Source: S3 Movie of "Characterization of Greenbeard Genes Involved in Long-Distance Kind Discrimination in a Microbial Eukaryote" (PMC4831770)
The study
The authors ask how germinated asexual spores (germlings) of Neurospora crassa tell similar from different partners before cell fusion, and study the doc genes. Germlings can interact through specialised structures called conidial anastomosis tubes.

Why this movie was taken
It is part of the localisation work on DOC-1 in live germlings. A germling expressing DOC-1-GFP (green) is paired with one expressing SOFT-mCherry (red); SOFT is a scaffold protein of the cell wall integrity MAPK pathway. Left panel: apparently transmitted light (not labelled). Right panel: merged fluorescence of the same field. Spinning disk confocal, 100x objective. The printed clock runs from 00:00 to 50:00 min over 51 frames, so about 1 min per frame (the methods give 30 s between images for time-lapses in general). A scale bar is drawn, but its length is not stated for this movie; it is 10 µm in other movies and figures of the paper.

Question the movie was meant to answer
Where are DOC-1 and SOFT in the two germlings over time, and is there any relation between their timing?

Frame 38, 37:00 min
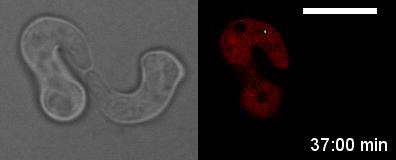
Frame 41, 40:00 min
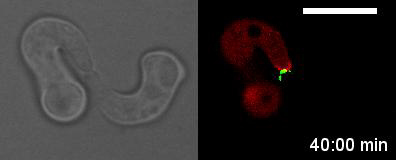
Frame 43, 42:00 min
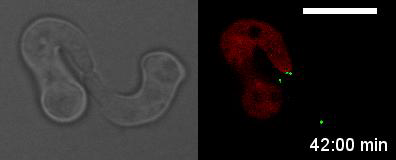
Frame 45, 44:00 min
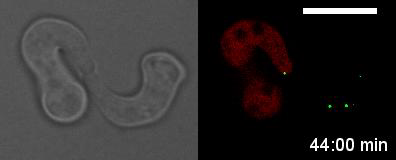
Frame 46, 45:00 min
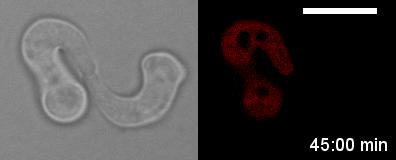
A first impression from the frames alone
DOC-1 and SOFT keep pulsing through about 14 min of apparent contact, with especially strong joint recruitment there. Seen: the tips look joined from about 36:00, yet both proteins leave, return at 39-40 min, leave by 44-45 min and return at 48 min. The paired signals at 40:00 and 48-49:00 look among the strongest of the movie, and the hook tip still creeps forward. Inference: touch alone may not switch the cells from long-distance dialogue to fusion; they may keep testing each other across the walls. Alternatives: the tips overlap in depth without firm contact, or the plane simply cuts the tips better late on.

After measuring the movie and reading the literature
Fungal cells keep signalling after tips seem joined
In one pair of young fungal cells, two signalling proteins left and returned to the meeting point on their usual beat after the tips appeared to touch, but the tips may only have overlapped, so continued signalling through true contact is not proven.

First, what could not be shown. Nothing in this single-plane movie proves that the two cell walls touch, and the nearest substitute test went against simple end-on contact. The front of the DOC-1 signal in one cell lies 5 px ahead of the SOFT edge of the other at 35 min, level with it at 40-42 min, and 4-6 px behind it at 48-49 min. The tips overlap in projection, either because one slides past the other or because one indents the other.

What is seen, in one pair: germlings homing on each other alternate, with SOFT at one tip when DOC-1 is at the facing tip, every 8-10 minutes. Outlines are apart to 35 min and abut at 36-37 min. Both proteins are then off the tips, return at 39-40, leave by 45 and return at 48 min. SOFT peaks at 4, 13, 23, 33, 40 and 48 min, so the beat is not interrupted. Body fluorescence is steady and no frames repeat. The count after apparent contact is one full pulse and one begun.

Two parts of the first reading fall. Recruitment is not jointly stronger: SOFT is about 29% higher in two peaks, while DOC-1 is greatest at 24 min, as in the authors' own plot. Continued creep is doubtful: a fit gives 0.55 px/min, but the tip is flat at 40-44 min and falls back at 50 min.

Other movies divide. In S4, DOC-1 nearly vanishes and returns after hyphal outlines meet, but those hyphae overlap. In S5, the cleanest end-on contact, the tip stops and MAK-2 stays flat for five minutes; strains and marker differ. So 1 of 2 repeats, and none at a clean contact. Pulsing may go with overlap rather than firm contact; this is inference from three pairs.

The paper plots the late peaks without marking contact (S5B); Figs 4, 5 and 6 show other times or pairs. Elsewhere EOP-1, a SO companion, is reported to keep oscillating at the contact point, and adhered cwr-mismatched cells to keep oscillating, whereas HAM-5 is said to stay at contact until mixing, without SO. Two key papers could not be opened.

What remains is a modest new case for DOC-1 and SOFT in one pair. Why pulses persist, and whether cells test each other across walls, is untested.

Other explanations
1) Tips slide past one another at different depth without firm contact; still long-distance phase (about 40%). For: SOFT and DOC-1 signals overlap by 4-6 px late, outlines superimposed, S4 hyphae overlap, S5 end-on contact stops pulses. Against: outlines press together at 36-38 min; one tip indenting the other would also give overlap. Not excluded.
2) Contact made but contact arrest weak, e.g. from tagged, Ptef1-driven SOFT (about 7%). For: low so or blocked MAK-1 gives cells that do not stop at contact. Against: no coiling; advance after 40 min uncertain.
3) Focus makes the pulses (about 3%): body intensity steady. Focus or geometry may well explain the 29% rise in SOFT (about 40%).
4) Already fused, post-fusion cycle: unlikely, no red in the partner, clipping noted.

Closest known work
Nearest: PMC13075794 (opened, passages): GFP-EOP-1, which co-localises with SO, 'continued to oscillate at the contact point' after physical contact. Same behaviour, different protein; it also says EOP-1 and SO alternate until contact and then accumulate there, whereas SOFT here leaves at 44-47 min. Left as new: only that DOC-1 and SOFT do so in one pair, contact unproven.
PMC7159315 (opened, review): cwr-mismatched adhered cells keep oscillating; same, but in blocked pairs. Its primary paper was not found.
PMC4238974 (opened, passages): HAM-5 stays at the contact site until mixing, SO not seen there; differs, and counts against generality.
PMC6455062 (opened): SOFT cycles last for the duration of chemotropic growth.
PMC9550227 (opened): adhesion without fusion; no oscillation passage. PMC12561907 (opened): CSR-3 gathers at contact. PMC10522335 (opened): only a passage on low-calcium contact without fusion.
PMC5992588 and PMC2780775 could not be opened and may report this already.

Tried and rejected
Duplicate frames, brightness jumps, bleaching and focus as source of the pulses. Joint amplification: rejected for DOC-1, weak for SOFT. Continued creep after 40 min: withdrawn as uncertain. Discarded measures: tip tracker of a check before frame 36, red-green distance of a check (colour bleed); in a check the hook-edge segmentation before 35 min is only approximate, and medians at 34 and 43 min include distant puncta, so only the front of the signal is used.

